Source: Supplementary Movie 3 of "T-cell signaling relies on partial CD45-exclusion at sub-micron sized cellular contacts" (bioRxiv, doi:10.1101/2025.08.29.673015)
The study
The authors add human primary CD8+ T cells to living monolayers of U-2 OS osteosarcoma cells and image the interactions, varying the adhesion molecules and T-cell receptor ligands on the target cells.

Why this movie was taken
It is a whole-cell overview without added T-cell receptor ligand (no ImmTAC) and without introduced ICAM-1. The U-2 OS cells carry CD58-HaloTag at wild-type level in place of their own CD58. Cyan: CD58 (JF549 dye), on the U-2 OS cells; the authors use its local accumulation as the marker of close contact. Magenta: CD45 (SiR-labelled antibody), used as a marker of the T-cell surface. Light-sheet (eSPIM) imaging; maximum projections, xy above and xz below. 37 °C; one image about every 10 s; clock 00:00 to 05:00, read as min:s. Scale bar 10 µm.

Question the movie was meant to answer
How do T cells behave on this monolayer, and does the CD58 signal change where the cells meet; if so, where and when?

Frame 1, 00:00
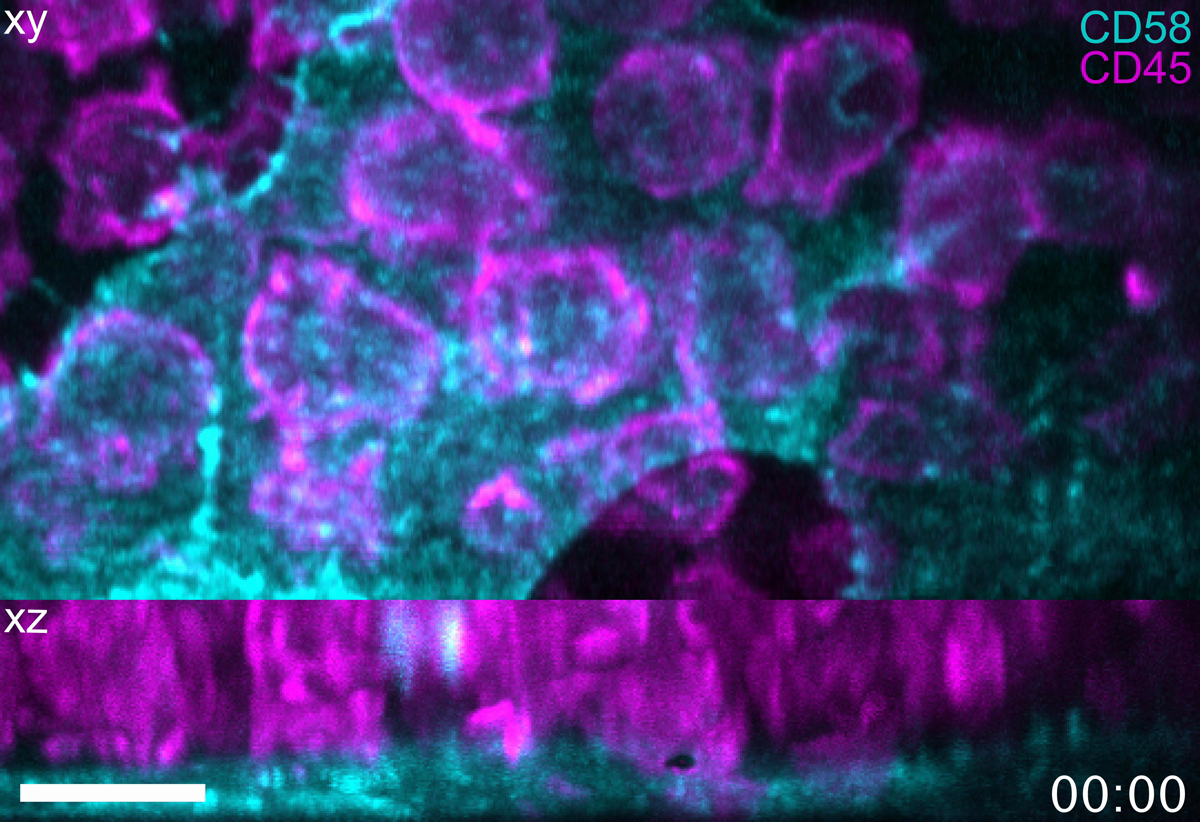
Human CD8+ T cells lie on a living sheet of U-2 OS cells, and the question is whether they make close contact without an added T-cell receptor ligand or introduced ICAM-1. T cells normally probe a target with microvilli and thin protrusions. Where the membranes come within about 15 nm, CD2 on the T cell can bind CD58 on the target. CD58 diffuses in the target membrane, so binding should trap it beneath the contact, while the bulky phosphatase CD45 tends to be excluded from such narrow gaps. Only the U-2 OS cells carry the tagged CD58, so local enrichment reports their side of the contact.

At the start, the T cells are already crowded onto the monolayer: in side view their CD45 layer sits directly above the CD58 layer. Many are rounded and 8–10 µm across, while others are angular or extended, suggesting some are already crawling. CD58 is spread over the U-2 OS surface, with its brightest lines along cell margins, probably edges or folds where membrane stacks up in projection. Fine CD58 spots and short streaks also lie within several T-cell outlines. These could be early contacts or pre-existing membrane texture; one frame cannot separate them, so the test is whether they form, persist or move with the T cells.

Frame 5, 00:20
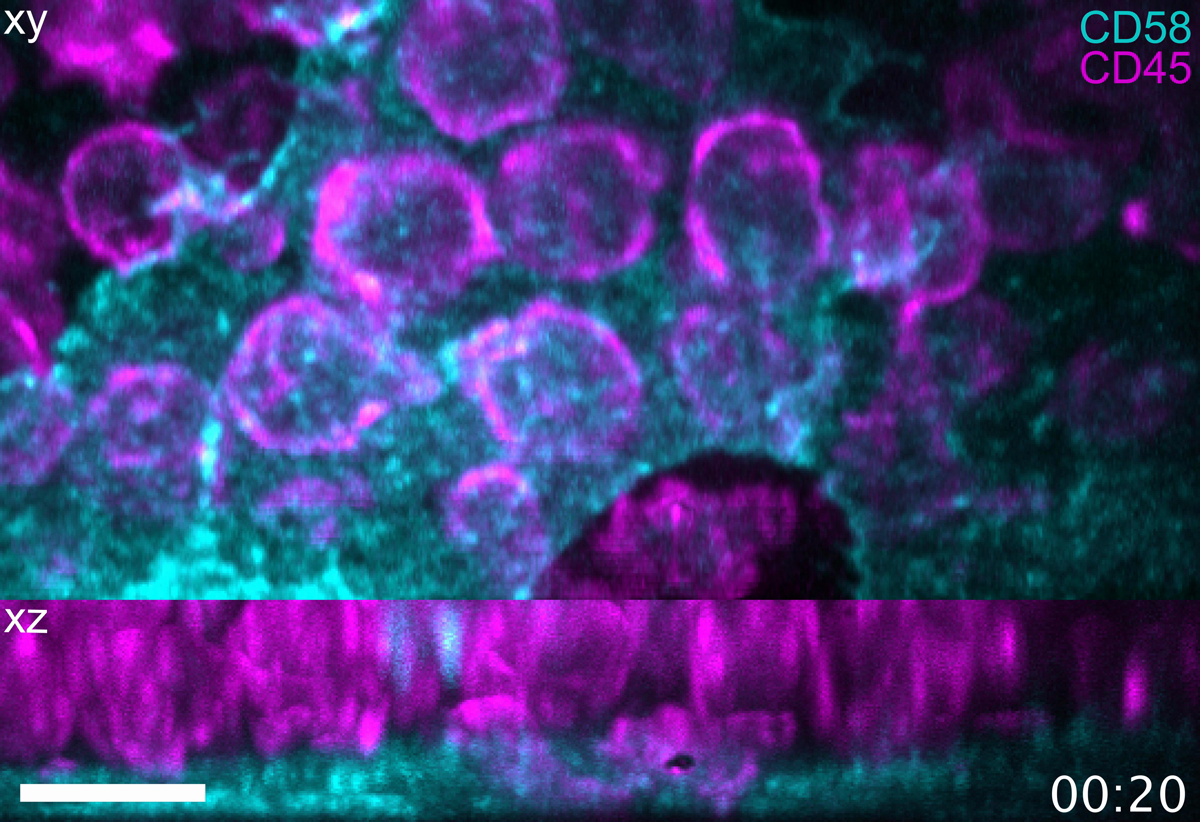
The T cells are moving across a U-2 OS sheet that hardly moves, so their hold on it is still weak. Several rounded T cells shift a few micrometres in 20 s, while the monolayer's gap and main CD58 margins stay put. Neighbours in the upper rows move in roughly the same direction, so medium flow or jostling may be adding to active crawling. Other cells change shape: one draws out a short process toward its neighbour, and in the bare gap a T cell's CD45 footprint expands, probably as it spreads on the exposed substrate.

CD58 has not clearly collected into a contact that travels with a T cell. The hooked streak under one upper T cell is left behind when the cell moves off, so it was probably a U-2 OS edge. Beneath the central T cells, fine spots rearrange within 10 s, including one that brightens and then weakens. These could be brief microvillus-sized CD2–CD58 contacts, but moving membrane folds would look similar.

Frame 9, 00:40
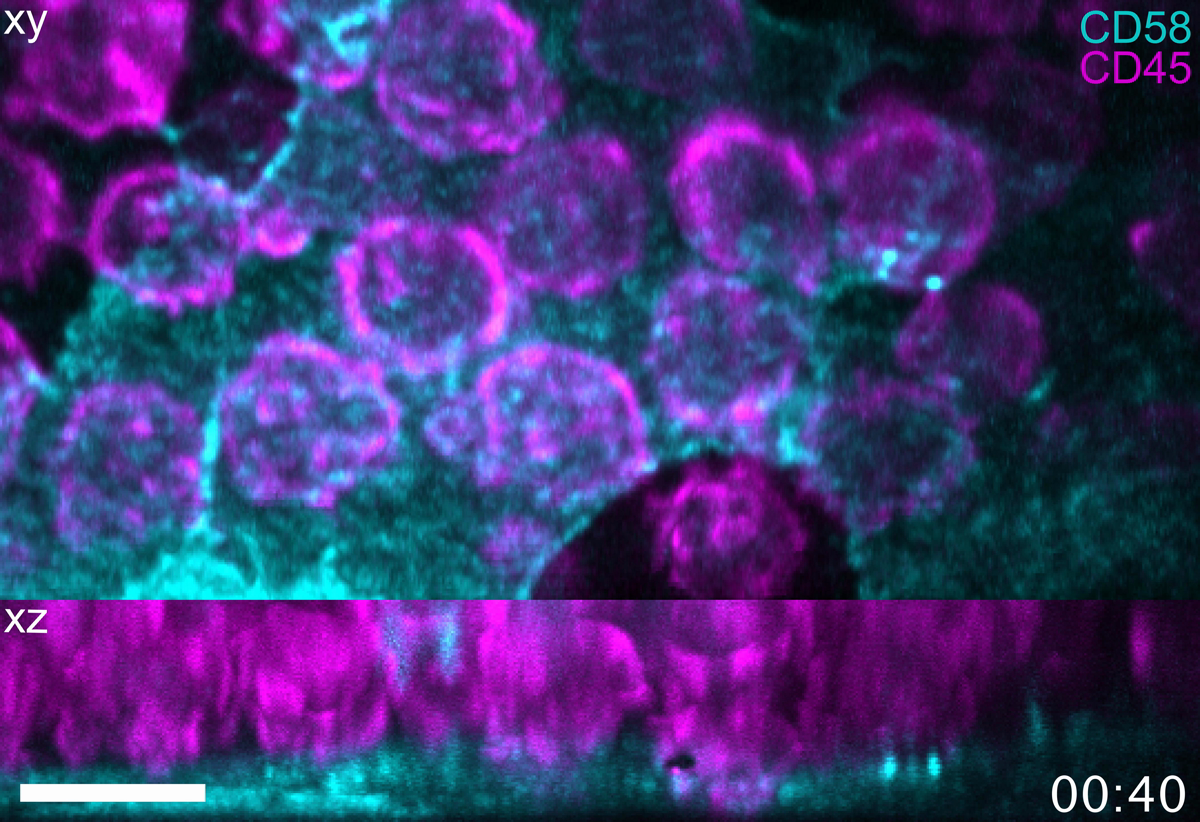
CD58 now gathers into compact spots beneath a T cell, the best evidence so far for close contact without added receptor ligand or introduced ICAM-1. Under the rounded T cell in the upper row, on the far side of the bare gap, diffuse streaks give way to small spots by 00:30, then to a few much brighter puncta near its edge at 00:40. In side view these puncta lie at the top of the U-2 OS layer, just below CD45, as expected if CD2 on protrusion tips is trapping diffusing CD58. A gathered membrane fold remains possible, since a U-2 OS edge lies nearby; persistence or movement with the T cell would help decide.

This T cell stays nearly in place, while several others slide roughly 2–3 µm. The unequal movement argues against uniform flow as the sole cause. Another T cell shifts farther over a U-2 OS margin, and the bright CD58 tongue beneath it disperses, so accumulation is not yet general.

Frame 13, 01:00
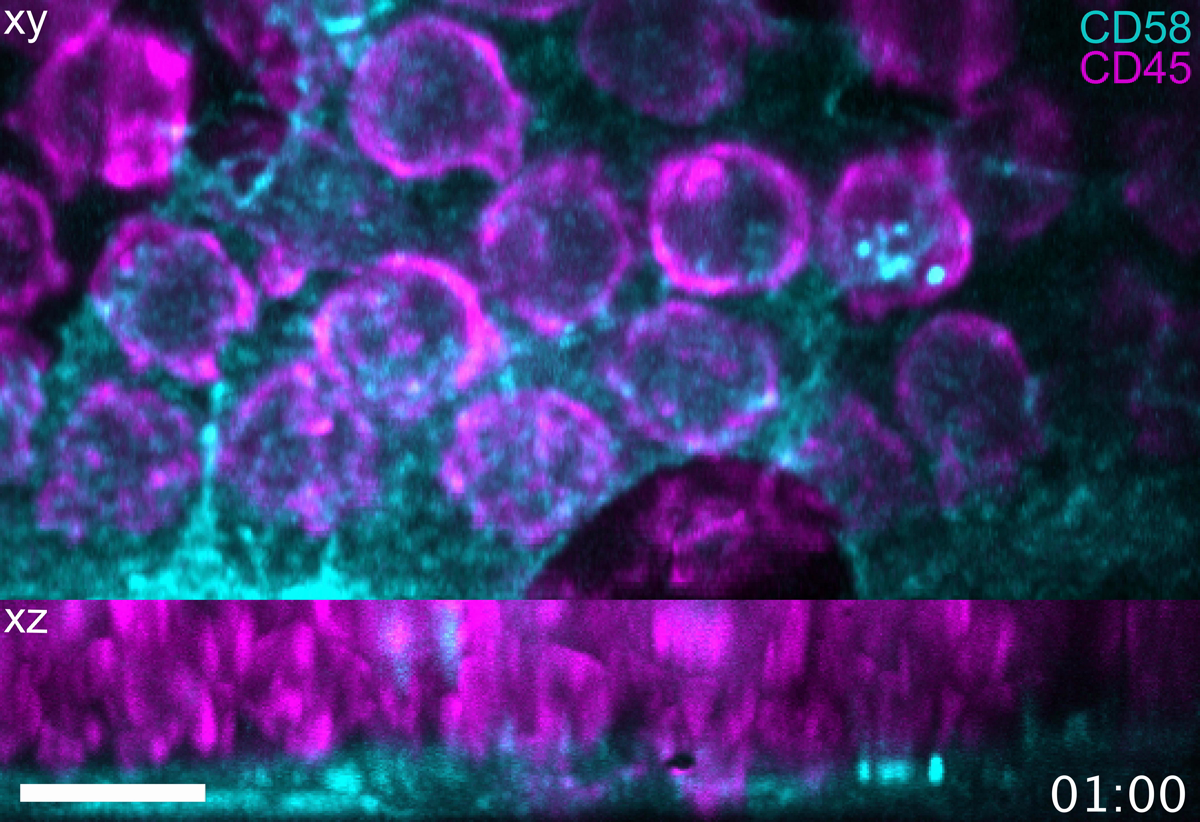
The T cell in the upper row is consolidating its CD58 contact: the puncta persist for 20 s and multiply into a small cluster. Five or six are present by 00:50, and at 01:00 they lie further inside the cell's outline, because the T cell has contracted and shifted over them while the brightest one stays almost fixed on the monolayer. That spot has also grown and remains at the top of the U-2 OS layer in side view. Discrete, growing spots fit CD2-rich protrusions capturing more diffusing CD58 better than a membrane fold, and the T cell is probably now held there. CD45 exclusion cannot be judged through a projection of the whole cell.

The other T cells have not engaged this way. Several slide 2–4 µm in mostly the same direction, with only diffuse or fine CD58 beneath them, so co-presence with CD58 is not enough. A U-2 OS margin beside one departing T cell shortens and bends, perhaps from ruffling or tugging.

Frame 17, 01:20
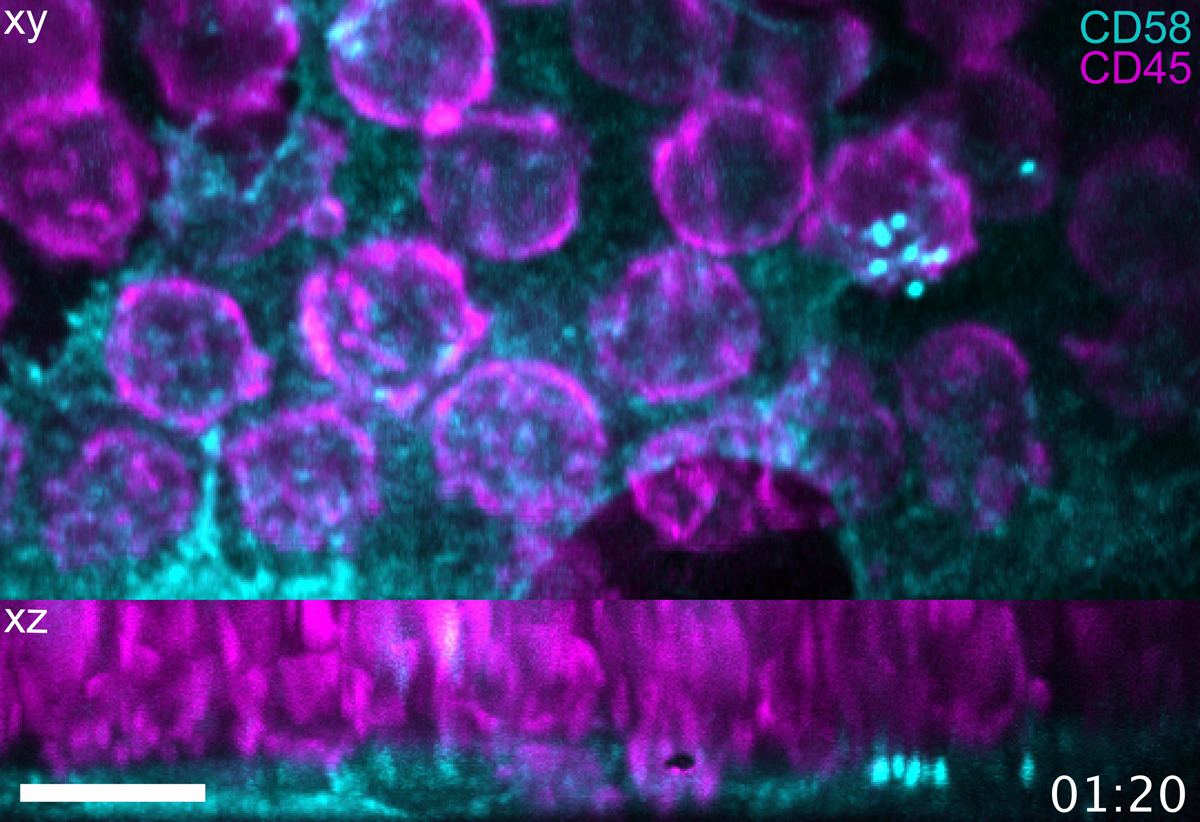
A second T cell now gathers a CD58 spot, while the first keeps its CD58 cluster and rearranges it. In the neighbour toward the sparse side of the monolayer, a faint CD58 streak tilts and shortens by 01:10, then is replaced by one compact, bright spot at 01:20, at the top of the U-2 OS layer in side view. The first cell's puncta also emerged from diffuse streaks, so this may be a common early step, though one time point cannot show that the new spot lasts.

Beneath the first cell, the puncta crowd into an arc near its edge at 01:10, then separate into about eight. Its body shifts roughly 1–1.5 µm while the cluster stays broadly in place, now toward one edge. This fits mobile CD2–CD58 microcontacts that probably anchor the cell while its cortex moves.

Most other T cells still slide without puncta, now in diverging directions, which further weakens uniform flow as the explanation.

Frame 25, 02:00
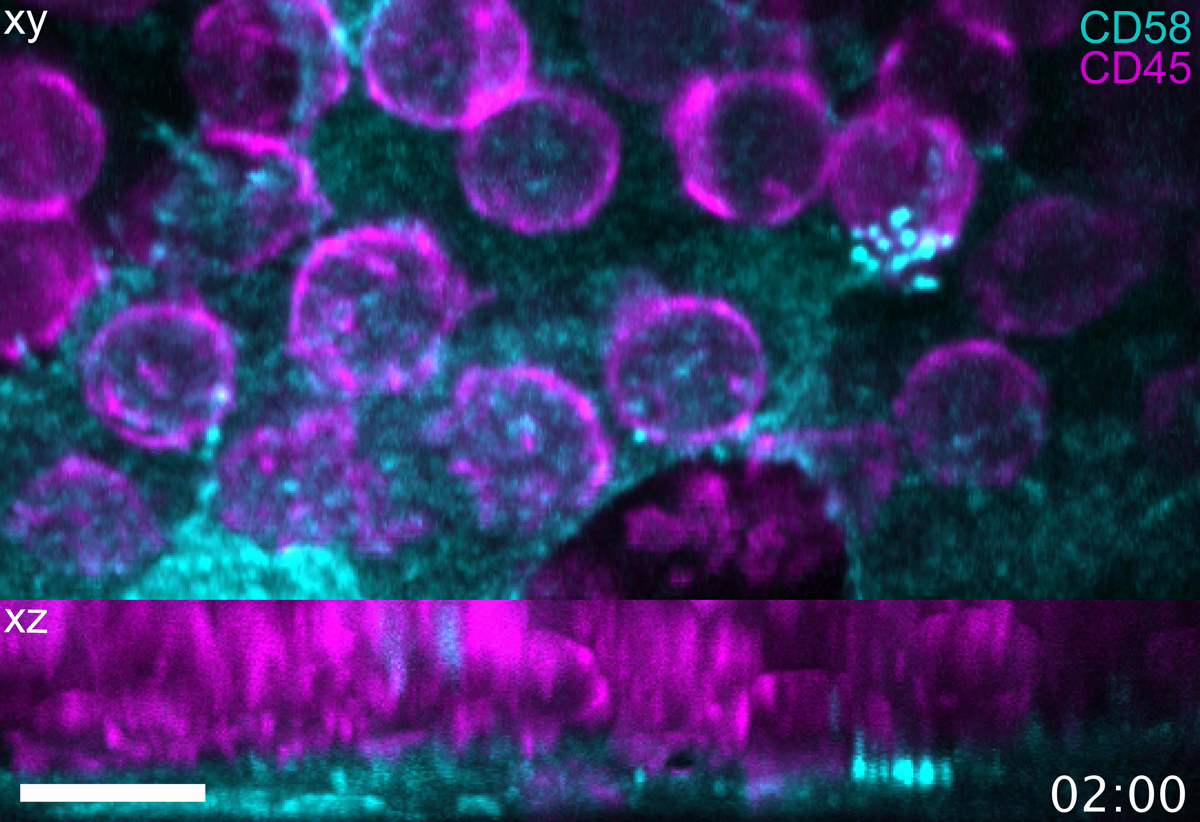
The first engaged T cell is strengthening its close contact, while its neighbour's contact proved transient. The first cell's CD58 puncta stay few until 01:40, then multiply to about a dozen by 02:00, widening the row at the top of the U-2 OS layer in side view. The body slides about 1.5–2 µm away while the cluster stays put, leaving it at and slightly beyond the cell's bright CD45 rim. A dim CD45 lobe has appeared on that side by 02:00 and still covers part of the cluster, so the cell is probably leaving a thin adhesive foot on the contact while the rest of it moves.

The neighbour's single spot fades by 01:30, and that cell moves off. One small, short-lived contact evidently does not hold a T cell. Another T cell beside the bare gap now has small CD58 spots at its edge, not yet shown to last.

CD58 also brightens in a broad patch along a U-2 OS margin, probably a ruffle or fold, so only discrete, persistent puncta beneath T cells indicate contact reliably.

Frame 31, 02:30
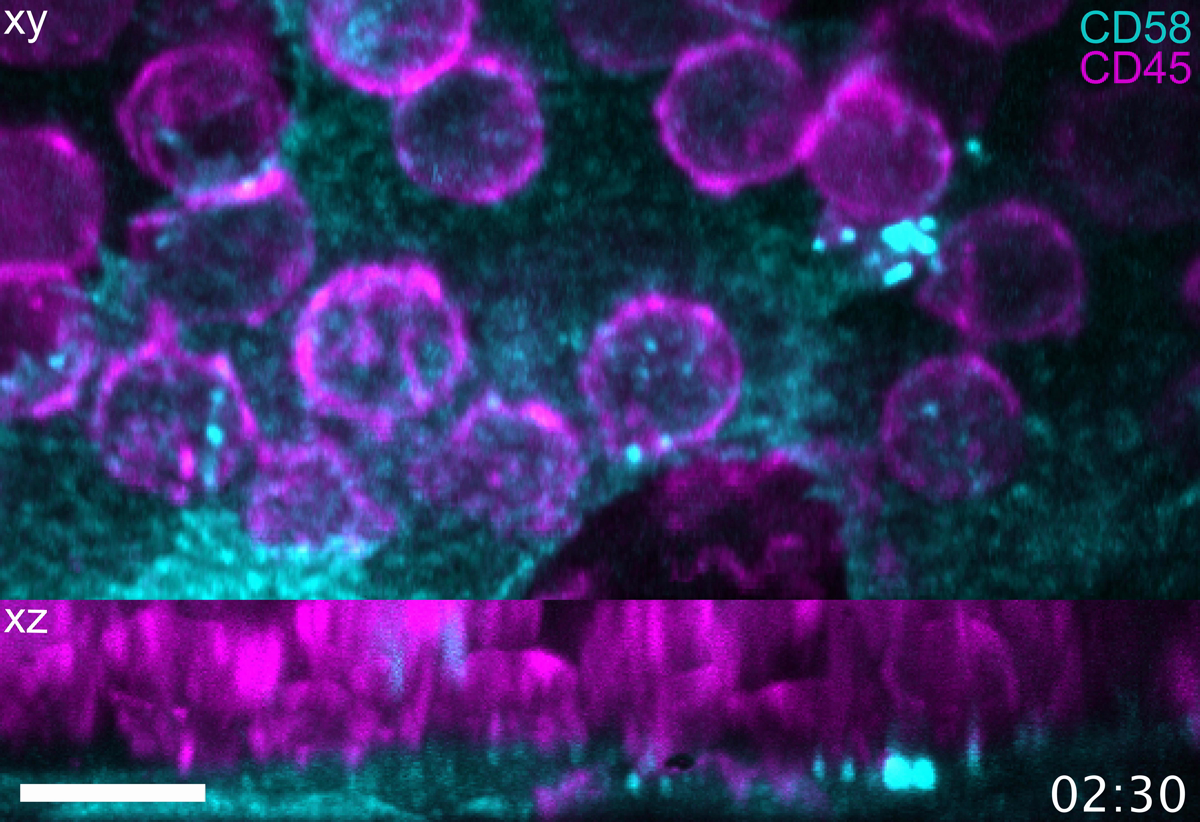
The first engaged T cell pulls its body off its close contact but leaves a broad foot of membrane on it, while the CD58 there stays concentrated and coarsens. Its separate puncta elongate into radiating streaks by 02:10–02:20, then pack into a few larger patches at 02:30, still at the top of the U-2 OS layer in side view. The body shifts about 1–2 µm, leaving the cluster outside its bright rim, yet a dim CD45 lobe roughly 4 µm wide still covers the patches. This is probably a flattened trailing foot; its low CD45 may mean thin membrane, exclusion or both. One outlying punctum, at a CD45-bright knob, rides about 3 µm above the others until 02:10 and comes down to the layer by 02:30, as if a protrusion had lifted U-2 OS membrane. A neighbouring T cell now abuts the patches, so it may share them.

Beside the bare gap, another T cell carries a few small CD58 spots at 02:10–02:30, but they do not grow into a cluster. On the crowded side, a T cell slides over a linear U-2 OS margin that looks beaded beneath it. Contact may be remodelling that ridge, though a fragmenting fold could look similar.

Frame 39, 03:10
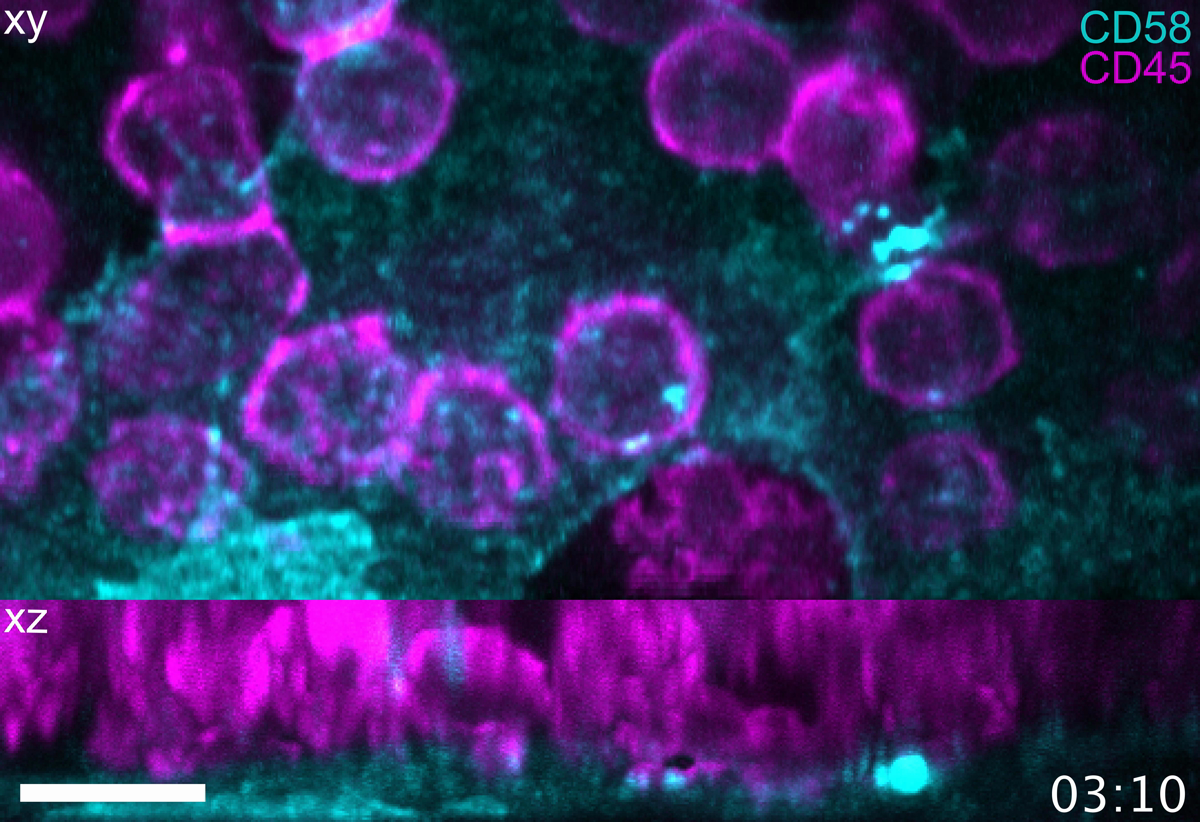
A second T cell is now building a close contact, while the first stays attached to its own. Beside the bare gap, fresh CD58 spots appear beneath the T cell by 02:50. The cell then slides about 2.5 µm while the spots shift no more than about 1.5 µm the opposite way, so they end up near its trailing side and enlarge into two small patches by 03:10, at the top of the U-2 OS layer in side view. CD2 on this cell is probably now capturing more CD58, though one frame cannot show that the patches last. Neighbouring T cells take the same step between 02:50 and 03:00, so the push is probably shared and the contact resists it.

The first cell's body draws out into a taper pointing at its stationary CD58 cluster, with small puncta near the tip, and its dim CD45 foot still covers the main patches, as expected if the adhesive end is under tension. The adjoining T cell slides about 5 µm past without dragging the cluster, which weakens the suggestion that it shares it.

The U-2 OS margin alternates between a line at 02:50 and beads at 03:00–03:10, and stays put as its T cell shifts, favouring a pre-existing ridge over a growing contact.

